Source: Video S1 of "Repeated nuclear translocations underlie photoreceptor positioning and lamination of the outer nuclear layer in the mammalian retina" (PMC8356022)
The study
The authors film photoreceptor nuclei in living retinal explants from young mice, track their positions along the apico-basal (radial) axis, and test which parts of the cytoskeleton matter.

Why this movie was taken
It illustrates the tracking method. The retina is from a postnatal day 3 Nrl.GFP+/+ mouse, in which post-mitotic rods express GFP (green); the rod soma is mostly nucleus, so soma position stands for nuclear position. No drug is mentioned. Explants were imaged by two-photon microscopy (1 µm z steps, one stack per 10 min) and tracked in IMARIS. The movie is a 3D rendering whose viewpoint and zoom change: a square block at first, a side view at the end. Grey spheres and thin coloured lines appear to be tracking spots and their paths; the colour code is not given. The scale bar reads 50 µm at first and 30 µm at the end. The clock reads 14:50:00.000 in both the first and last frames, so elapsed time cannot be taken from them.

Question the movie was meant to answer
Do rod nuclei change position during the recording, and if so, how?

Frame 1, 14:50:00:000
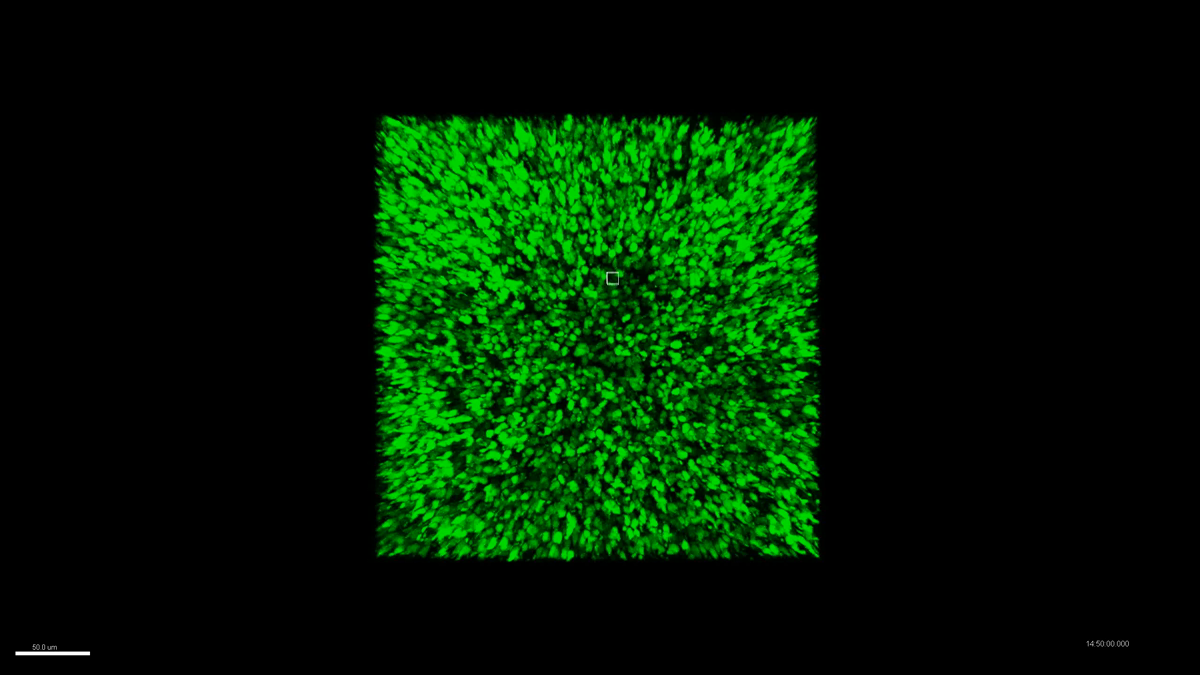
The developing rods pack the outer part of this postnatal day 3 retina, and the labelled population is dense enough that many somata nearly touch. GFP driven from the Nrl promoter marks cells that have left the cell cycle and committed to the rod fate. Dark gaps among them probably hold unlabelled neighbours, such as progenitors, cones and newborn inner retinal neurons, though dim or deeper rods could also contribute.

From other work, rods are still being born at this age. Progenitors divide at the apical surface, and their nuclei shuttle radially through the cell cycle. A young rod keeps slender apical and basal processes, along which its nucleus can shift before settling in the outer nuclear layer. Microtubule motors or actomyosin could drive that shift, or crowding by neighbours could push nuclei passively. Tracking individual somata should show whether they move, in which direction, and how steadily.

Here the block appears to be viewed roughly along the apico-basal axis: somata look round near the centre, seen end-on, and elongated toward the edges, where perspective exposes their sides. This fits radially aligned rods, although axial blur exaggerates the length. No tracks are drawn yet, so a single view cannot reveal movement.

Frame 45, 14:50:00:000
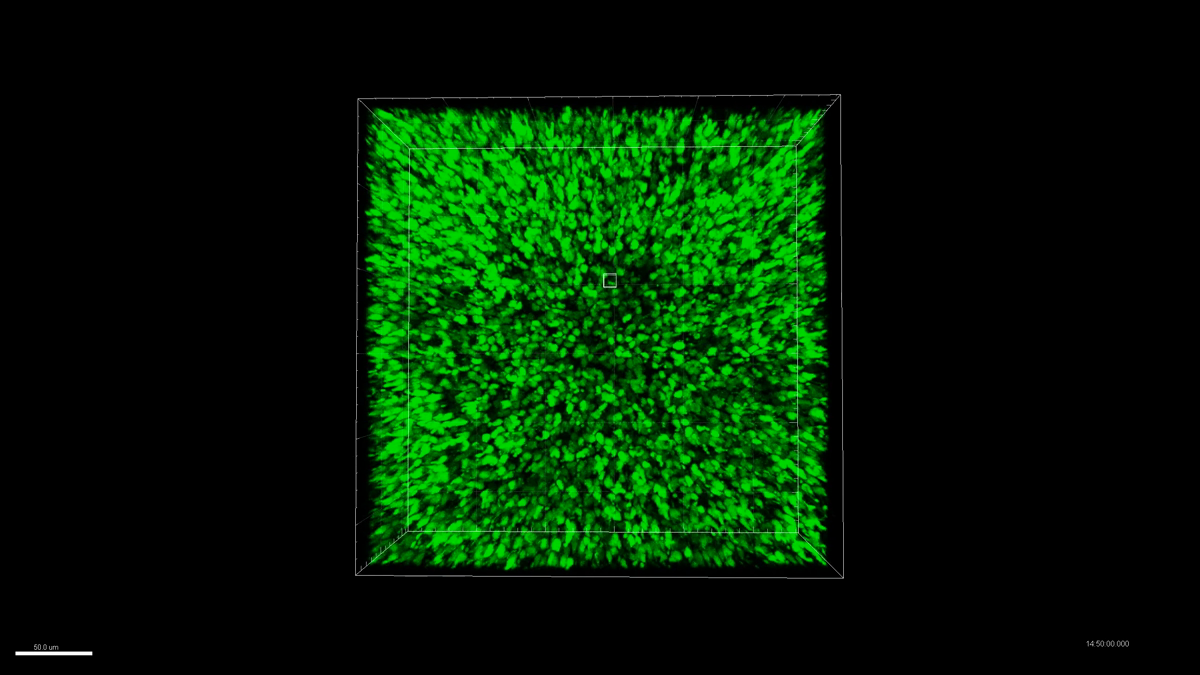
The rods show no visible rearrangement here: the same somata keep the same neighbours and the same dim gaps, and the clock reads the same at both ends. The slight enlargement comes from a viewpoint change, not tissue growth, so this stillness says nothing yet about whether rod nuclei move.

The outline now drawn around the volume supports the earlier reading of the geometry. Its near and far faces nest inside each other, so we are looking down through the depth of the tissue, probably along the apico-basal axis if the explant lies flat. Rods near the middle are therefore seen end-on, and those toward the margins show their sides. In this orientation a nucleus sliding along its radial process would move mostly toward or away from the viewer and barely shift sideways. Testing for radial movement will need a side view or tracks through depth.

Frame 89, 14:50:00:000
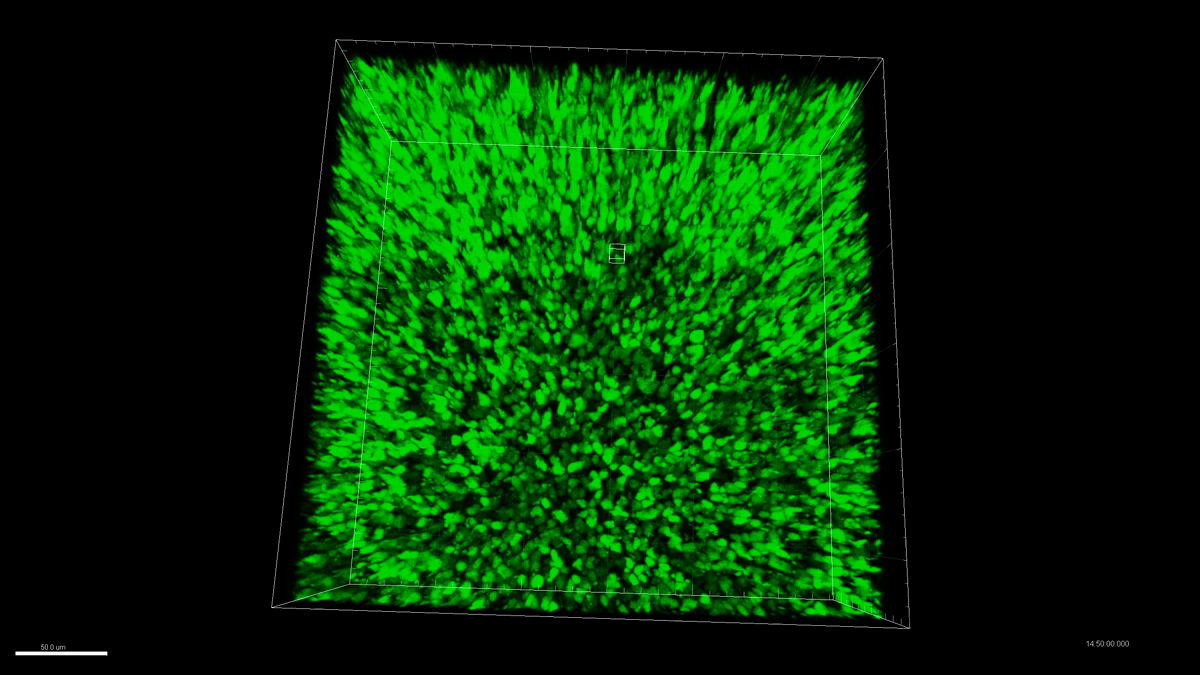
The rods hold their arrangement while the viewpoint tilts and closes in on the same block of retina. The clock has not advanced, so nothing here reports nuclear movement.

The tilt does test the geometry. Rods that looked round near the middle now show elongated sides, and the round, end-on zone has shifted toward the opposite part of the block. The elongation is therefore shared across the population along one common depth axis, rather than being a special shape of rods at the margins. That fits somata stretched radially and squeezed between neighbours in a crowded epithelium, but two-photon axial blur would lengthen them along the same axis, so their true shape stays uncertain.

The darker, gappier patch also shifts with the viewpoint, so it probably reflects sight lines between aligned somata more than a local shortage of rods. Unlabelled cells may still fill those gaps.

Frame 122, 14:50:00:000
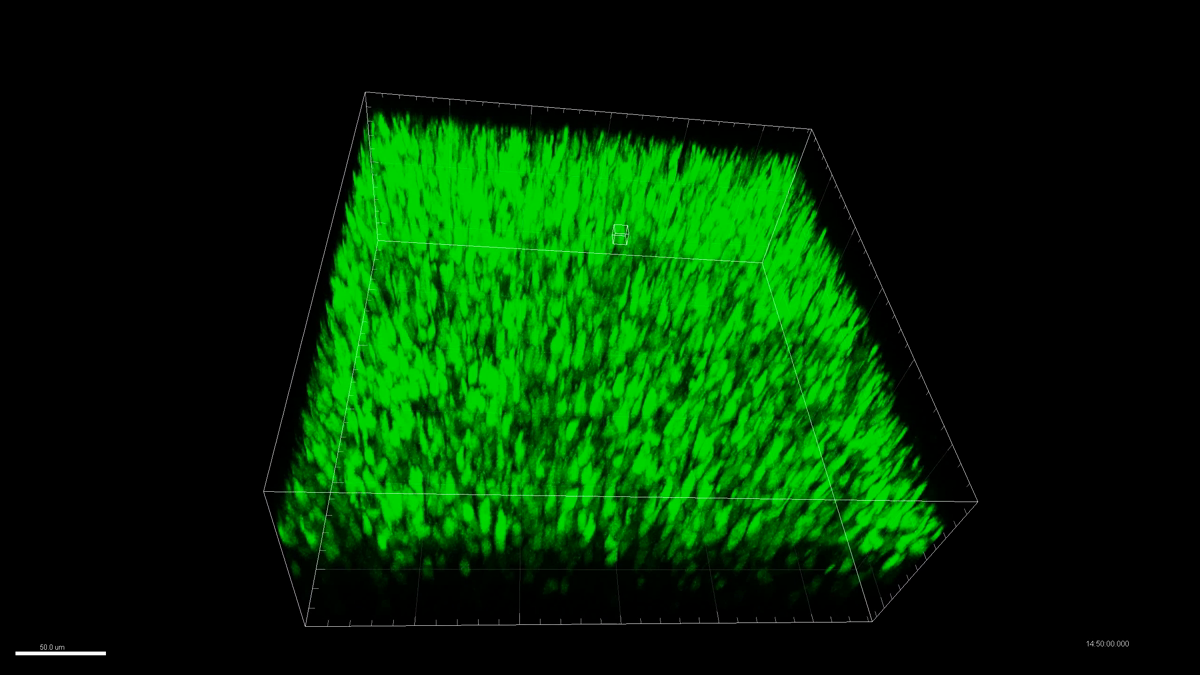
The rods show no movement of their own here. The clock is unchanged and the block is only being tipped toward a side view, but this exposes how they are layered. Bright somata form a dense band across the width of the block, and below its lower edge lie only a few faint, scattered ones in an otherwise dark zone.

From other work, most postnatal day 3 rods gather in the apical part of the neuroblastic layer, with some nuclei lying more basally among progenitors and newborn inner neurons. The sparse zone is therefore probably the basal side, and its faint cells could be rods yet to return apically. Signal loss with depth could also dim them, and nothing here marks the apical surface.

Elongated profiles now run nearly parallel across most of the block, supporting a shared radial axis, though axial blur still contributes. The darker patch has largely closed, as expected if it reflected sight lines between somata.

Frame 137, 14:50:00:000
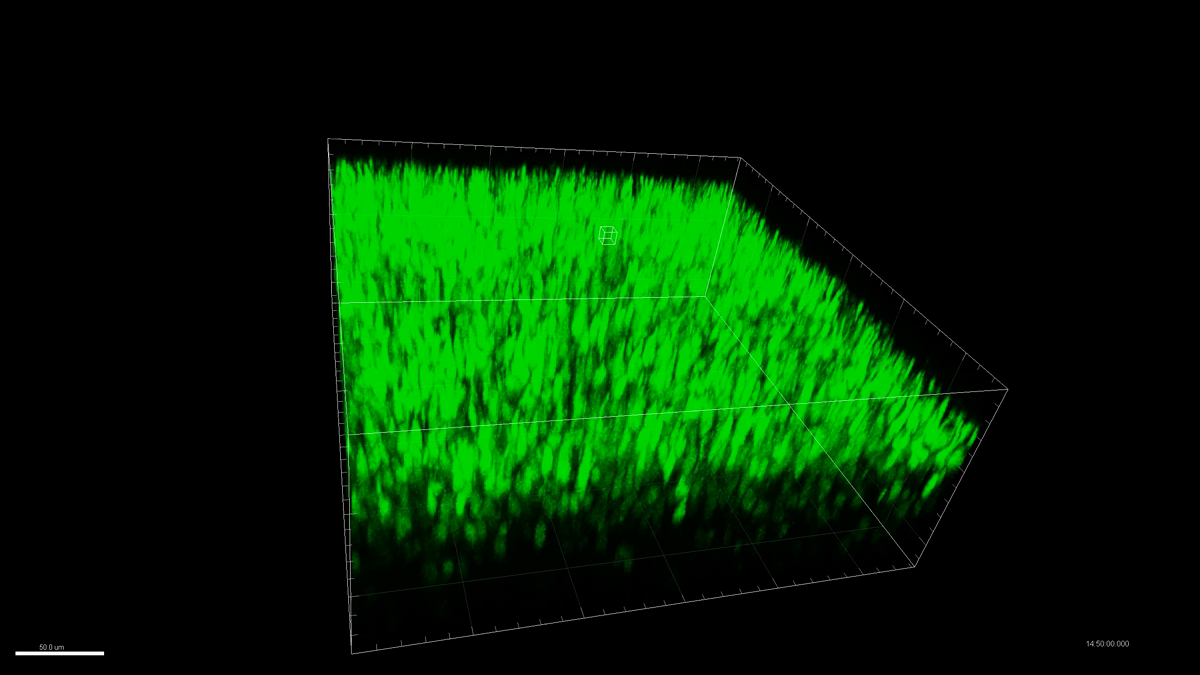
The rods still show no movement of their own, since the clock is unchanged and the block only turns further onto its side. The turn does reveal how they are layered. The dense band ends abruptly on one face, short of the imaged volume's limit, so that edge is probably a real tissue boundary and plausibly the apical surface. The opposite edge is ragged: a bright, elongated soma projects beyond its neighbours, and dimmer, scattered ones lie deeper.

This asymmetry strengthens the earlier reading of the sparse side as basal. A graded edge is what one would expect if individual rods occupied different radial positions, perhaps with some still in transit. The faint somata could be young rods still accumulating GFP, but scattering through the dense layer would also dim them. Position alone cannot tell a migrating nucleus from a stationary one, so the tracks are still needed.

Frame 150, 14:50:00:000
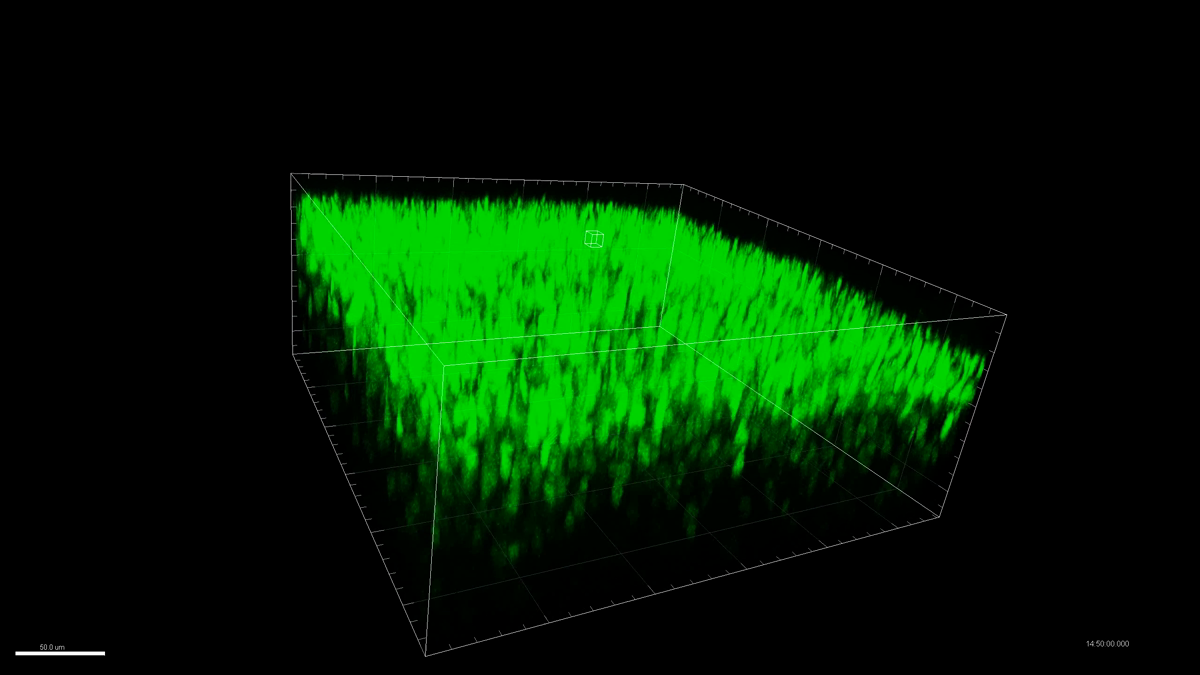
The rods themselves stay put, as the clock is unchanged and the block is only swinging round, but a second cut side now shows that their layering is a property of the whole sheet. On both sides the dense band sits against the presumed apical face and frays at its opposite edge into separate, dimmer, elongated somata. The graded basal edge is therefore not peculiar to one side of the field, as expected if rod nuclei throughout this patch occupy a range of radial depths.

At least one soma on the newly exposed side tapers toward the dense band. That could be the start of a slender apical process, the kind of path along which a nucleus might travel, but axial blur or an overlapping neighbour could give the same outline.

These isolated basal rods should be easier to track than those packed in the band, where neighbouring somata merge.

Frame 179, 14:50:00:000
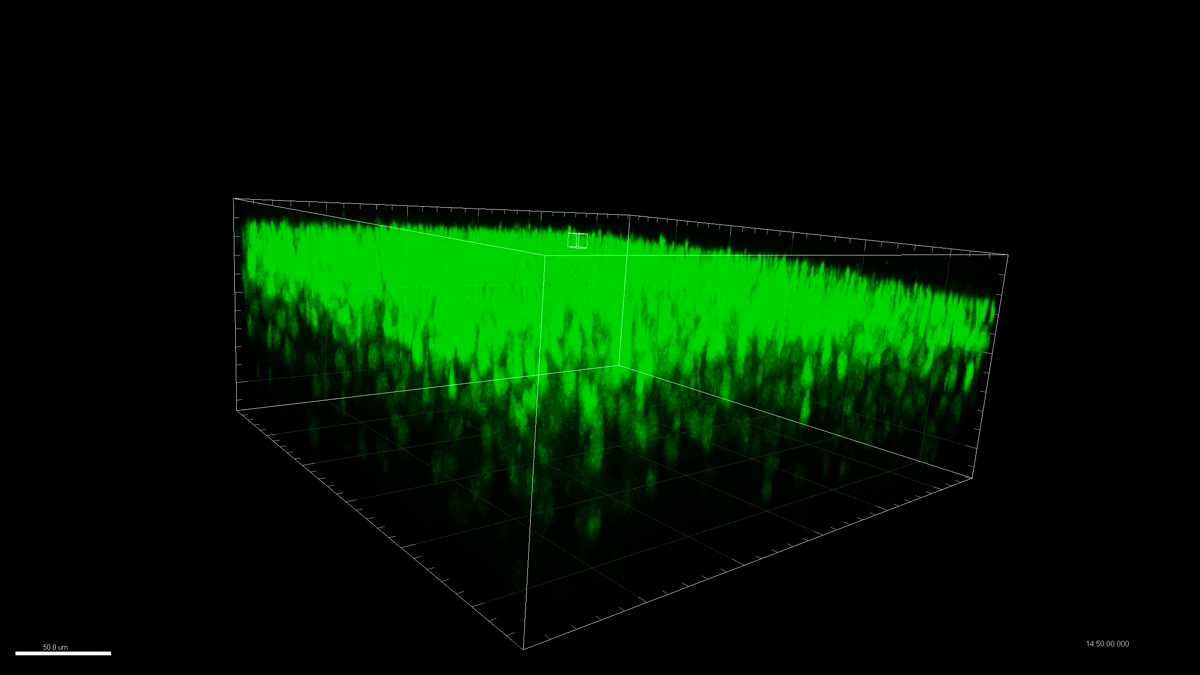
The rods themselves still do not move; the clock is unchanged and the block is only tipping closer to a side view. Their two borders now contrast sharply. The presumed apical edge is almost an even line, as expected if rods pack against a common tissue boundary. On the basal side, separate somata hang at many depths, well below the band.

The band looks more solid only because the sight line now crosses many overlapping rods, not because they have packed more tightly. The isolated basal somata keep their elongation along the same axis, which fits cells confined to radial paths, with axial blur still contributing.

The apical edge lies farther from the volume's top at one end than at the other, so the sheet is probably slightly tilted or curved. Radial position is therefore best judged against the local apical surface, since depth in the volume alone could mislead.

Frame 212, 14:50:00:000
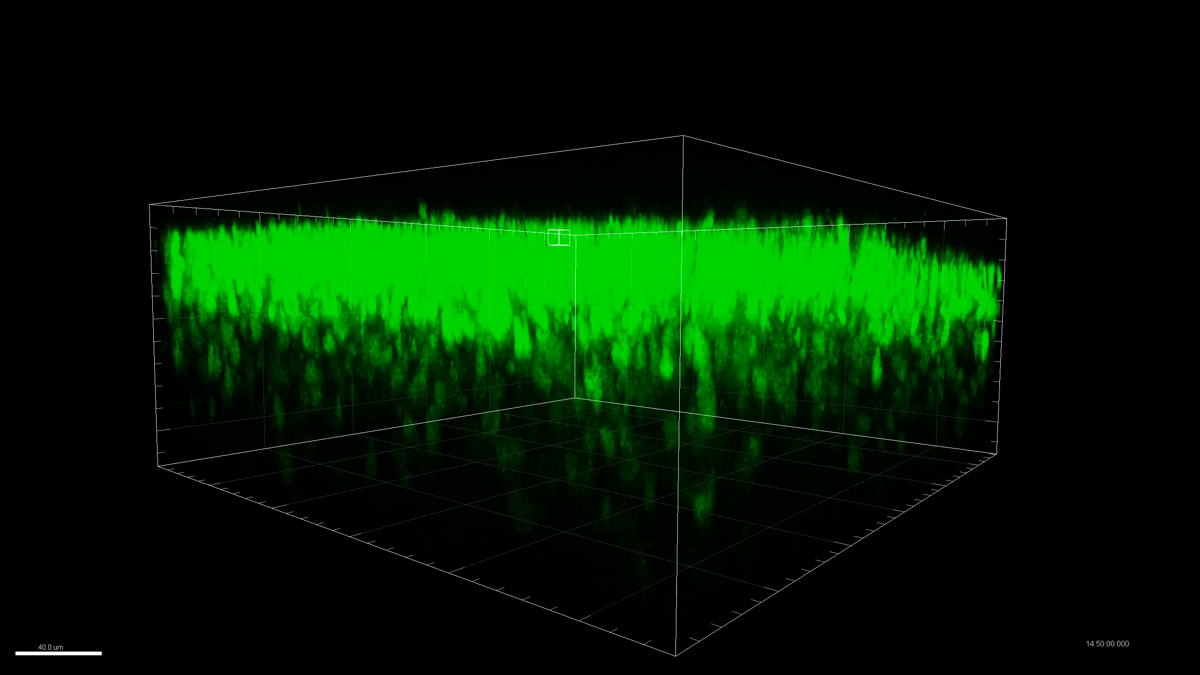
The rods still show no movement, since the clock is unchanged and the view only drops to roughly the level of the tissue. Seen nearly edge-on, the dense band is distinct from a deeper zone of dimmer, well-separated somata. The deepest lie at least a band's thickness below it, so this sample probably spans a wide radial range, although perspective exaggerates the depth of the nearest ones.

The apical edge is less even than I described: small peaks rise above it, and there is a notch toward the lower end. The peaks could be GFP-filled apical processes or somata sitting slightly higher, made visible by the grazing view; axial blur would lengthen either. The edge still slopes down there, supporting a tilted or curved sheet.

The bright basal soma that seemed to taper into the band does not keep that link as the view turns. In the tilted views a second bright soma sits directly above it; nearly edge-on, it stands clear with at most a faint thread overhead. Stacked neighbours therefore explain much of the apparent taper, and an apical process, the likely guide for nuclear movement, remains possible but unresolved here.

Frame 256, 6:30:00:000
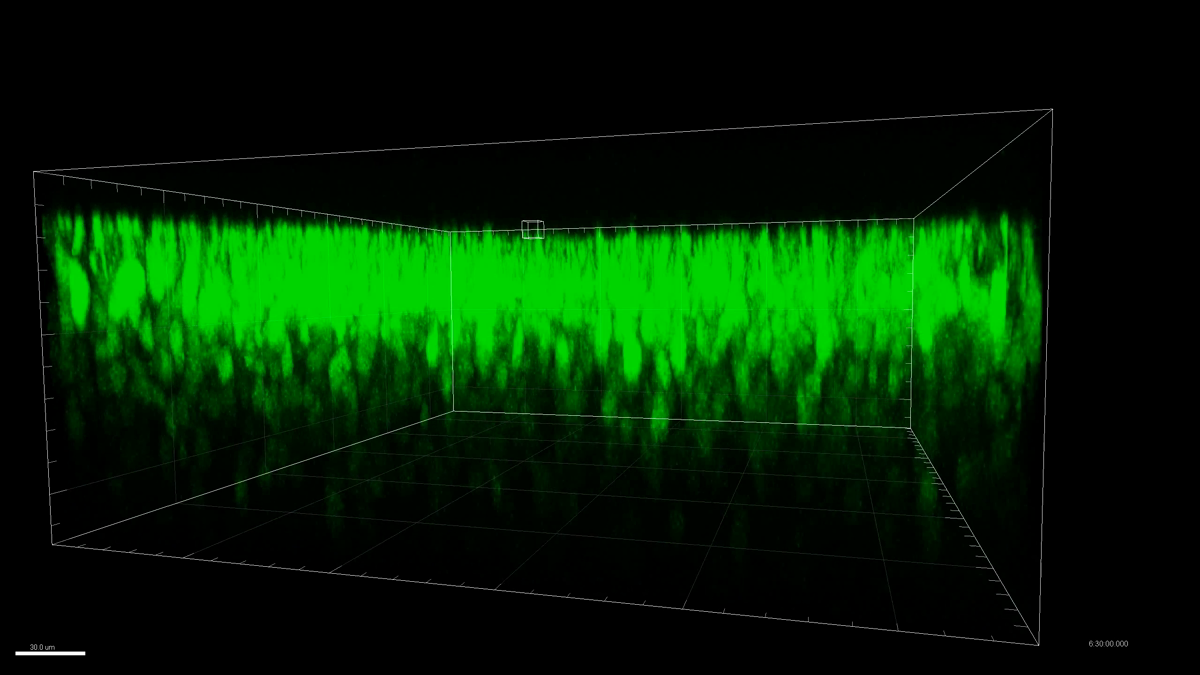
The rods are now shown at different times, and the sequence is running backwards: the clock falls from 14:50 to 6:30, about 8 h 20 min, or 50 stacks at 10-min spacing. The stillness in my earlier notes was therefore one held late time point, and any movement seen here must be reversed to give its true direction.

The layering persists across those hours, with a dense apical band and a ragged basal fringe at both ends. The rods are not visibly collapsing into one layer, so any nuclear movement occurs within a stable overall distribution.

At the near corner, bright somata change outline and neighbours, and large elongated ones stand apart by 6:30. Rods shifting radially could do this, but explant drift could also carry cells across the volume's cut edge, and the turning, closer view makes identities uncertain. The looser-looking band may likewise reflect magnification, or fewer or dimmer rods earlier. Radial motion still needs individual tracks.

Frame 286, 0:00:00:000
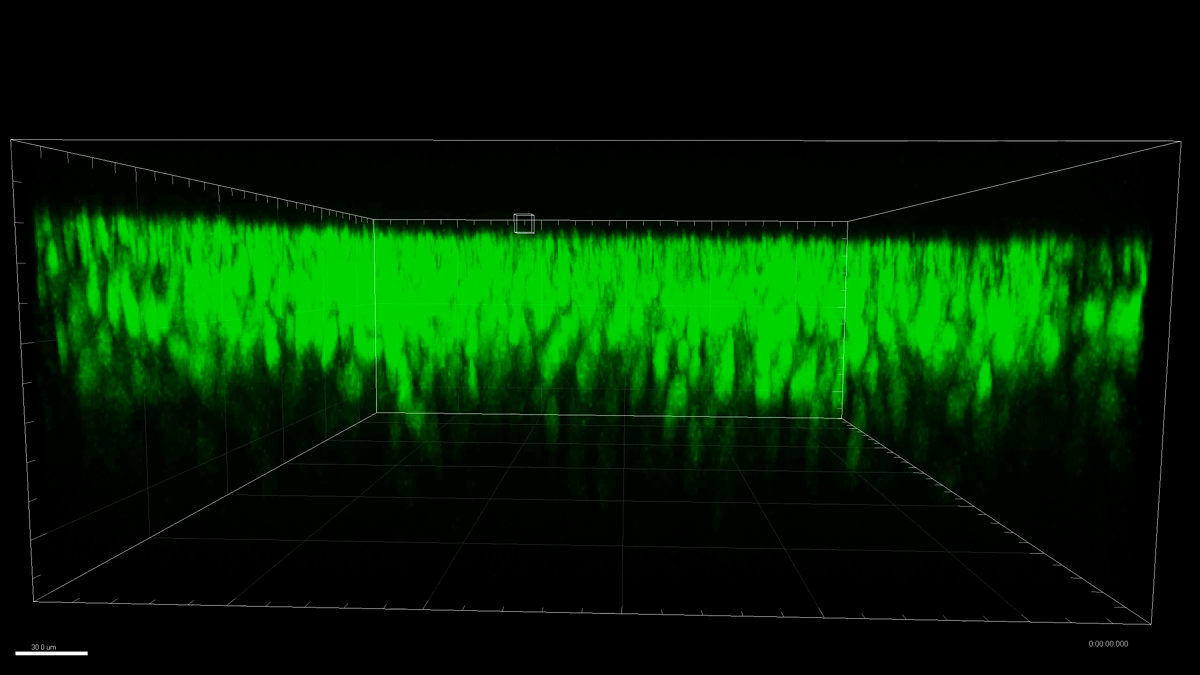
The rods keep their layered arrangement back to the start of the recording: the clock runs down from 6:30 to 0:00, still in reverse, so the layering persists across all 14 h 50 min. The band looks as densely packed at 0:00 as at 6:30, which weakens my suggestion that rods were fewer earlier; its signal is at the display ceiling, so whether they were dimmer cannot be judged.

The basal fringe does change. At 0:00 many bright, elongated somata hang just below the band and few lie deeper. By 6:30, in true order, the band's basal edge looks tighter and more dim somata dot the deep zone. Some fringe rods may have moved apically while others moved basally, or newly committed rods may have accumulated GFP deeper down, but the turning view exposes different cells and could produce part of this.

Near the cut corner, bright somata swap neighbours repeatedly. The apical edge also sits at a slightly different level in the volume, possibly from explant drift, so only single-cell tracks corrected against that surface can separate nuclear movement from tissue movement.

